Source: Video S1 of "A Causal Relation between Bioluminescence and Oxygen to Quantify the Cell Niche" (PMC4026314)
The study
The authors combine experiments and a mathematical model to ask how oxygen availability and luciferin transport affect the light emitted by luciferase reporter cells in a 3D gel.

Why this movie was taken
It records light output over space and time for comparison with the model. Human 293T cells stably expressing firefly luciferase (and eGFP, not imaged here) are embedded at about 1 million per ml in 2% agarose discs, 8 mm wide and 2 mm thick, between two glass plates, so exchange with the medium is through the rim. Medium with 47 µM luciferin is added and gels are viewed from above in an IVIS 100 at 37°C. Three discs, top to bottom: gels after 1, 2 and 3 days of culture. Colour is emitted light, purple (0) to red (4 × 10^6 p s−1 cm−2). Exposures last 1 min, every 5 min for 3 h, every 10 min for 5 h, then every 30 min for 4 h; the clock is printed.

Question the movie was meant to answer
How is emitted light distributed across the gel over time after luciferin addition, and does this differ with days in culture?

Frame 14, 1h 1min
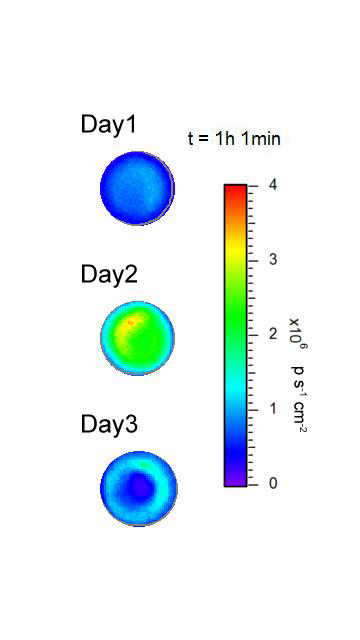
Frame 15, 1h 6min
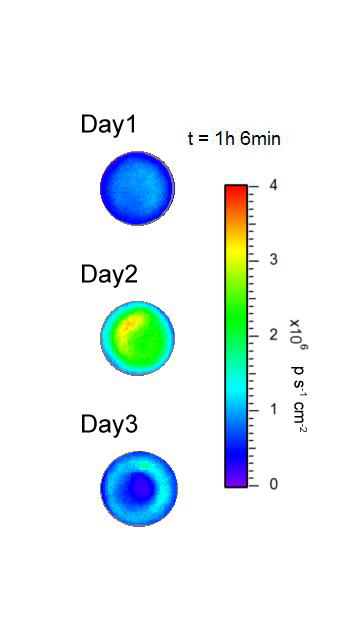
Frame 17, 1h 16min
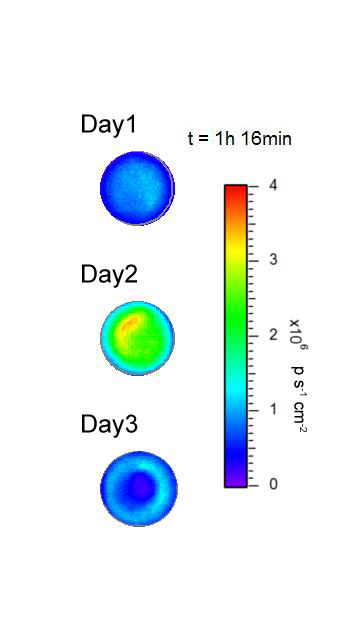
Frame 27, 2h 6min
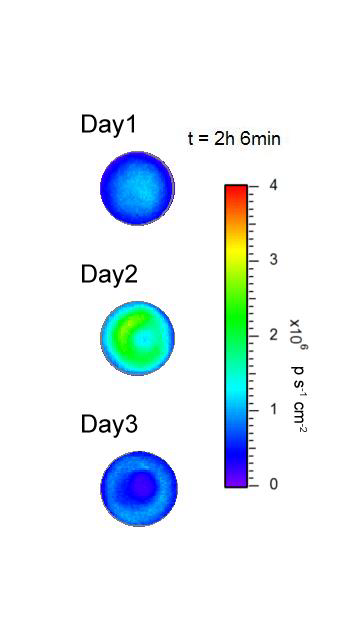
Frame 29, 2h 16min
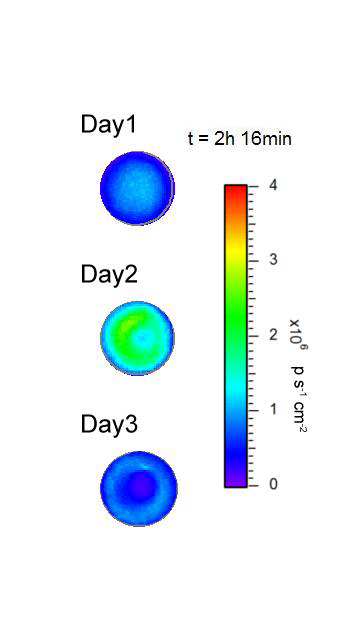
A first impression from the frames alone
Day 2 core rises for about 1.5 h, then breaks sharply: a possible built-in respirometer. Seen: the core brightens until about 1h31, has a distinct dim spot by 1h41, loses almost half its light by 2h06, then levels off. Day 3 turns down after about half an hour; day 1 forms no dark core. Established: luciferase stays near-saturated until oxygen is very low, while respiration consumes oxygen almost independently of concentration until then. Inference: this predicts a long silent delay followed by a sudden break, with the delay set by starting oxygen divided by cellular demand. Break time might therefore report relative oxygen demand, perhaps about threefold higher at day 3 than day 2. Overlapping luciferin filling makes that ratio rough.

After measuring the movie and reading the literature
Glowing gel cores dim abruptly, perhaps lacking oxygen
In two of three filmed gels full of light-emitting human cells, the centre brightens, then abruptly loses half or more of its light and levels off; running out of oxygen would explain this pattern, but oxygen was not measured at that moment and the authors' later readings do not show an oxygen-free centre.

What is missing comes first: nobody recorded core oxygen at the break, and no gel had its density, starting oxygen or respiration changed. The cause is therefore untested, and there is one gel per culture day.

The observation holds. Converted to radiance, the day 2 core rises to 2.48 at 81 min, drops to 1.28 by 126 min and stays near 1.2 past 200 min. The fitted break is at 84 min. Day 3 breaks at about 27 min, to 0.29 of its peak; day 1 has only a broad maximum. So 2 of 3 gels break. Measurement adds that the break comes almost at once from core to 2.4 mm, while its depth falls off steeply outwards.

A resource used up in the core, with light spreading sideways, gives this pattern. In a radial model, changing only the consumption rate reproduces the timing and most of the graded loss in both gels. Product inhibition without respiration, run in the same geometry, does not: it peaks rim first and dims all radii equally. This favours oxygen, which firefly light is known to need.

Several results go against it. The model works only with an assumed 4 mm outer diffusion path and 1.2 mm blur; at 0.5 mm blur the core goes nearly black and outer radii keep rising. The blur was never measured. It needs about four times the authors' day 2 consumption; with their rates nothing breaks. Their beads read about 11-17% oxygen at the centre, highest on day 3, although rates were fitted for 12 h after luciferin. Their microscope trace of the day 2 centre is smooth. Day 3 breaks slightly earlier outside than at the core. A dish-wide change remains possible.

The built-in respirometer rule is not supported. In the fitting case the break comes at 85 min where starting oxygen over demand is 53 min, because oxygen keeps diffusing in. The demand ratio is nearer 2.1-2.7 than 3 and depends on geometry and starting oxygen.

The paper already plots earlier peaks with culture day and proposes them as an oxygen readout. It does not describe the core break or plateau; its day 2 still is from 70 min. Self-made anoxia in culture is known. What is left is a conflict of sign worth testing: early peaks may mean faster exhaustion, not more oxygen.

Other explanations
Luciferin-driven inactivation or product inhibition (about 12%). Authors invoke luciferin-dependent decay for day 3. I ran it without respiration in the same geometry and blur, seven settings: peaks run from rim to core (for the setting matching the day 2 core peak: 40 min at 2.9 mm, 85 min at core) and losses are about equal at all radii (0.48-0.52 left). Data: 71-81 min and a graded 0.49 to 0.80. These forms do not fit; other forms were not tried. In its favour: day 3 breaks slightly earlier outside than in the core (24-25 against 27 min), and it could explain the slow rim fade.
Luciferin uptake alone: smooth, at most -0.2 %/min; not favoured.
A dish-wide change of temperature, pH or medium oxygen (about 15%): for it, near-identical break times at all radii; against it, the five-fold grading of loss towards the core. Not simulated; no temperature or pH record exists. The small-blur failure of the oxygen model keeps this rival alive.
Lower starting oxygen on day 3 at day 2 demand (about 8% as sole cause): starting at 30-50% of air saturation gave core peaks only by 55-60 min and shallow losses (0.70-0.90 left) against 27-31 min and 0.29. It can still bias the ratio.
Display, splice or position artefact (<3%): colours match the bar, neighbouring gels do not jump at the same clock time, and the decline spans many frames. Plate contact or a bubble could set the off-centre position.
Core cell death: paper's centre viability about 90% on days 2-3; not favoured.

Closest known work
Nearest: PMC4026314 (source, opened), same gels, peak timing as oxygen readout. New here: the core break, its plateau and radial grading in 2 of 3 gels, and the possibility of opposite sign.
PMC3723249 (opened, partly): U87 firefly light falls when oxygen is removed and returns on reoxygenation. Same dependence; hypoxia is imposed, no self-timed break.
PMC11321643 (opened, passages): time to 1% O2 depends on density, volume and vessel, and cells can make their surroundings anoxic. Same depletion timing, but measured with optical sensors.
PMC2364618 (abstract only): luminescent worms dim under azide; loosely related.
From memory, not tested: dimming luminous bacteria as a classical oxygen assay; my search showed no such paper.

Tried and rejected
Outward-moving break front: none seen out to 2.4 mm at 5-min sampling.
Rim at air saturation: no late break at D 2e-9; at D 1e-9 a core break at 80-85 min was possible but outer radii kept rising.
Paper's consumption rates: no break.
Lower starting oxygen alone for day 3: too late, too shallow.
Inhibition or luciferin uptake without respiration: wrong radial order and grading.
Oxygen model with 0.5 mm blur: fails on core floor and outer radii.
The model is a plausibility test with hand-chosen luciferin transport, affinities, outer path and blur; few combinations were run, and part of a check's output was cut off.

